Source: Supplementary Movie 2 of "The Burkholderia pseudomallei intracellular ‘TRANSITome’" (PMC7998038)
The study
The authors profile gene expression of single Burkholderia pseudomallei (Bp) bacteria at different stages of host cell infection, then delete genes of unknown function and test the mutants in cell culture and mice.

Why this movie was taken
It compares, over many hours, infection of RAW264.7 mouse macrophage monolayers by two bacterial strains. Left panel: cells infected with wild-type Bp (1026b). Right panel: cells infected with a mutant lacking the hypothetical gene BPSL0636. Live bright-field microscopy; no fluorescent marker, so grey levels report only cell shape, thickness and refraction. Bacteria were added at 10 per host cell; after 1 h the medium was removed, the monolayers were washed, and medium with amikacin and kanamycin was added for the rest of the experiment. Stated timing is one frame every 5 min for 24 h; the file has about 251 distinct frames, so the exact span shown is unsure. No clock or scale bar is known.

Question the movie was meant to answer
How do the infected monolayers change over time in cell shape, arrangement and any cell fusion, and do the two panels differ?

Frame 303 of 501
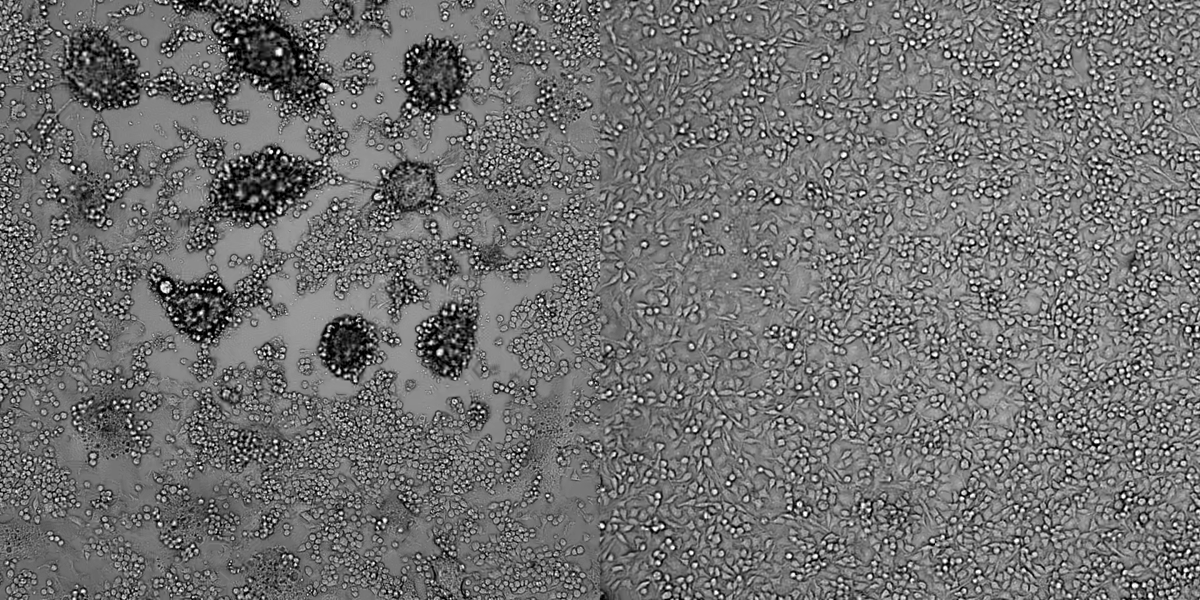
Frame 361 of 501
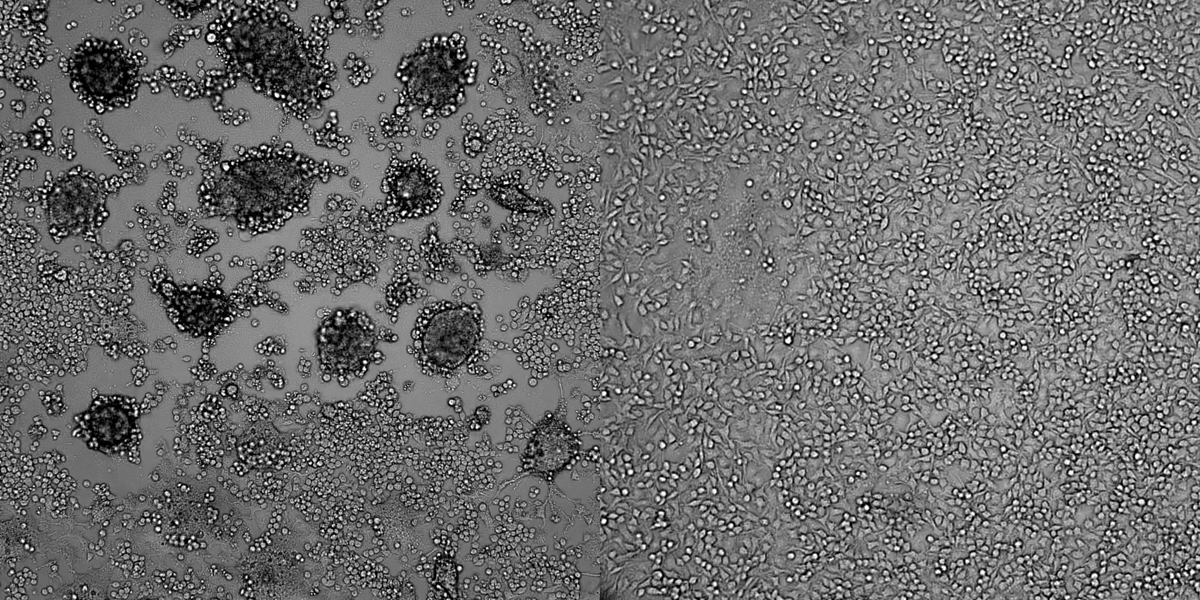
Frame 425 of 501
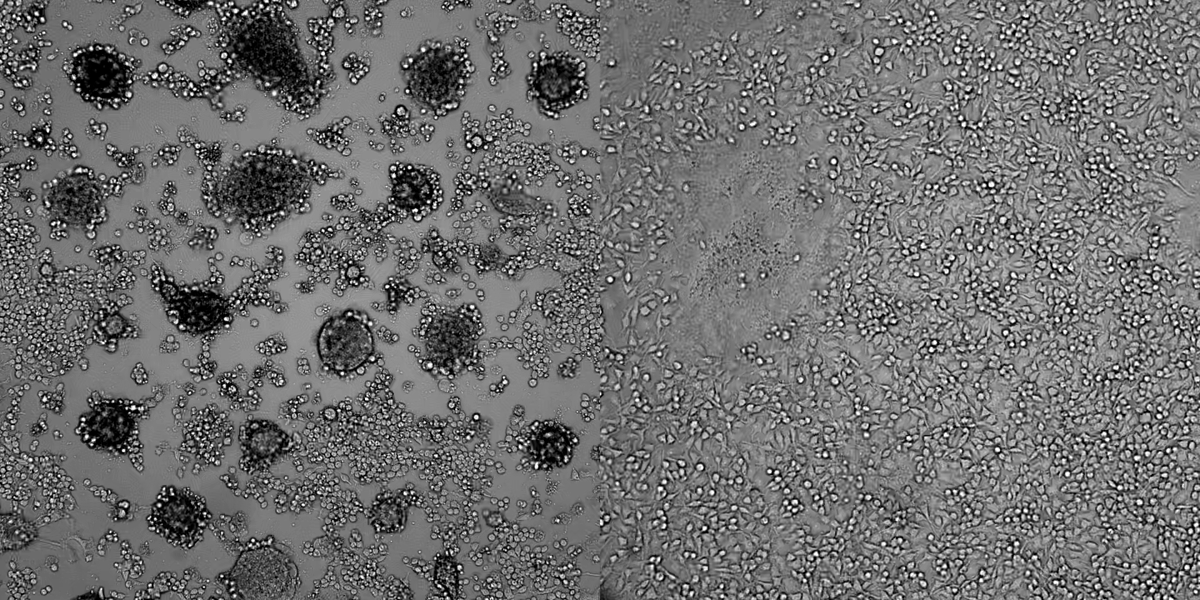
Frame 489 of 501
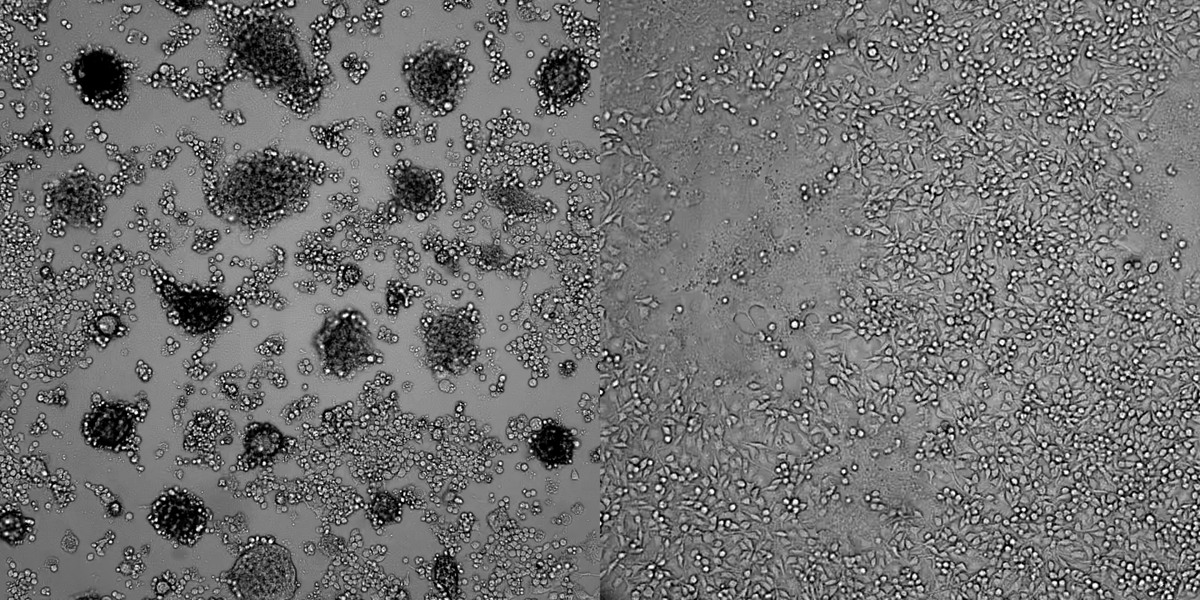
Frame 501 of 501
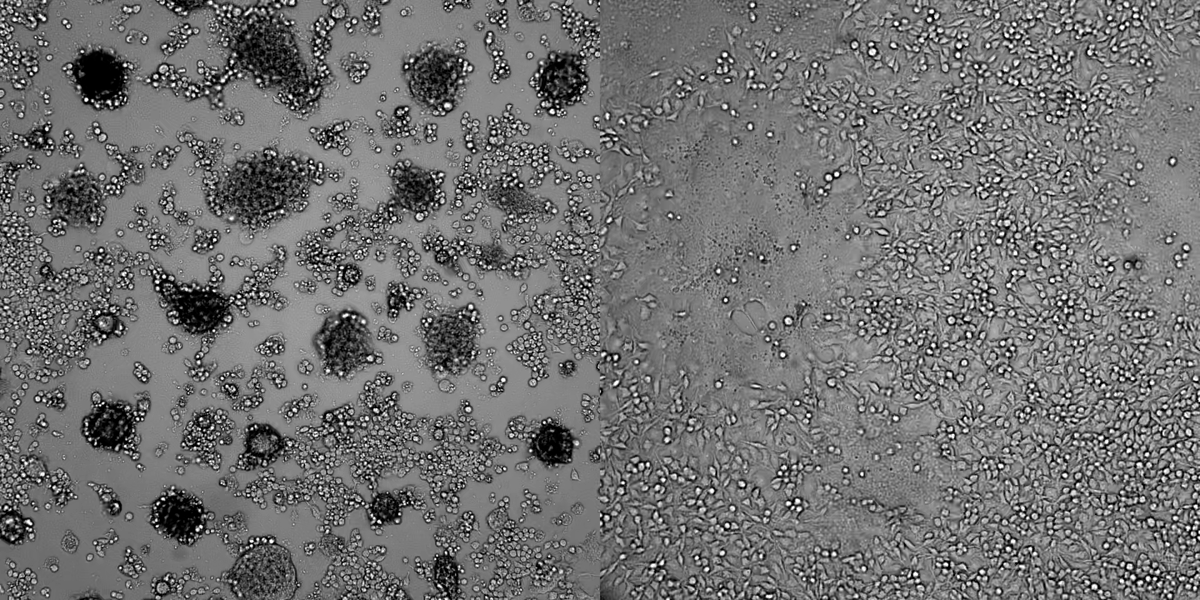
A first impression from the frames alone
The mutant seems impaired in starting fusion foci, not in spreading them: one late focus outgrows the wild-type ones. Seen: no mutant focus is clear until about frame 301, but the first one then widens steadily, and by 443-489 it covers a broader area than any single flat wild-type giant cell had before collapse. The notes' rough area steps (about fivefold, nearly threefold, nearly twofold over similar intervals) imply a radius growing by similar increments, like a plaque front moving at constant speed. Inference: a mutant poor at membrane fusion or intracellular motility should make slow foci. Few, late foci with a near-constant front fit a defect before fusion, such as uptake, phagosome escape, early survival or a replication lag. A rare bacterium that overcame the block, or a suppressor, would look the same. Caveat: magnification and density may differ between panels.

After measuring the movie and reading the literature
Late mutant fusion sheets grow wide, comparison confounded
In one filmed well, macrophages infected with a bacterium lacking one gene began fusing late and in only four visible places, and those patches then widened no more slowly than the patches in the single normal-infection well; because the host cells in the two wells already looked different at the first frame, the film cannot say whether the gene affects starting, spreading or both.

The decisive test cannot be run: this is one mutant well against one wild-type well, on host monolayers whose local densities do not overlap. The claim below covers four mutant foci and ten wild-type foci, not the strains.

After infection, B. pseudomallei makes macrophages fuse into giant cells. Is a mutant lacking BPSL0636 bad at starting these patches, bad at enlarging them, or both?

Seen. In the mutant well a granular patch appears by about frame 241, not 301, and becomes a thin sheet with granule clusters and membrane-edged holes, so it is fused cell. Its equivalent radius rises from 11 px at frame 301 to 114 px at 501. Three more foci start later. All four widen by 0.23-0.54 px per frame. Wild-type foci start by frames 43-61; three followed by eye widen about 0.1-0.2 px per frame, and ten of ten stay below about 40 px before they contract. So 'late, few and not slower' holds here. Constant speed does not: linear-area growth fits as well.

Against this reading. Wild-type radii count only the granular patch, while mutant radii count the whole sheet, so the contrast is overstated by an unknown amount. The monolayers differ from frame 1: crowded round cells with wild type, spread spindly cells with the mutant. The companion movie reuses the same wild-type recording, and its other mutant, BPSS1818, makes still wider sheets on spread cells despite small plaques.

Against my own rival. Inside the mutant well, denser neighbourhoods were not slower; the densest focus was fastest. Density alone is therefore unsupported as the explanation. Cell shape and competition among foci remain, untested.

The paper reports a delay in 'spread and/or fusion' and 25% invasion with early replication near wild type, which fits four foci against fifteen to twenty. But in HEK293T cells plaque number is unchanged and diameter more than halves, the opposite of a pure founding-number defect. Late onset could reconcile this: growth time would be 0.3-0.6 of wild type and the plaque ratio is about 0.44. That is arithmetic across cell types. Complementation is shown for replication, not for giant cells.

Verdict. Observation partly confirmed. Impaired founding in this well is seen; its cause is untested. Intact spreading is possible but unproven. Few, late giant cells from a block before fusion are known for the bsaZ mutant; what is left as new is onset and front rates for four foci.

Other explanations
1. First reader's reading, a defect only before fusion with spreading intact (about 25%). For: 4 of 4 mutant foci are not slower than the 3 WT foci followed; density inside the well does not explain their speed. Late-onset arithmetic can shrink 24 h plaques (inference): growth time mutant/WT is about 0.58 for the earliest focus and about 0.3 averaged over four; HEK diameter ratio about 0.44. Against: unmatched wells, n=1 each, WT sizes are lower bounds, HEK plaque number unchanged.
2. Spread/fusion defect as the sole cause, in line with the authors' wording (about 10%). For: small HEK plaques; the top-left focus is the slowest (0.23, 0.34 edge-corrected). Against: the fronts seen here.
3. Suppressor or rare escaper (<5%). Against: four separate foci, all growing. Untested: nothing was recovered.
4. Delay partly technical: unequal dose, clock or cell state (about 10-15%, overlaps the best explanation). For: no clock, different cell shape. Against: endpoint stain also lacks large giant cells.
5. Bare substrate or unfused cells: rejected for the main mutant sheet.

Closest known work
Nearest opened: PMC4077104, which describes a B. pseudomallei bsaZ (T3SS-3) mutant in RAW264.7 with delayed vacuole escape, reduced early replication and sporadic MNGC formation. Same: few or late giant cells from a block before fusion. Differs: another gene, endpoints rather than tracked radii in the passages read; uptake was normal there, reduced here. Left as new: only onset times and front rates for four foci in one BPSL0636 well. PMC11358695 (opened): TetR-like regulator mutant with smaller MNGC diameter at 24 h, an endpoint that cannot separate late from slow. PMC3660431 (opened by word search, no match): quorum sensing and multinucleate cells, abstract only. PMC7082077 (listing only): host GBPs restrict fusion. PMC2446725 and PMC3136274 unavailable.

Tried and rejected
Fixed-centre radial profiles failed: stray round cells reset the radius and WT foci, visible by eye, were missed; replaced by component area for the mutant and gridded crops for WT. Low-body-density fraction for WT mixes gaps with fused area and misses granular patches, so not used for WT focus size. Density as the sole reason for fast mutant fronts: tested inside the mutant well, came out against. Magnification: rejected. Repeated frames: none identical; periodic jumps hit both panels and look like re-encoding. Single focus: rejected. Constant speed: not distinguishable from linear area growth.

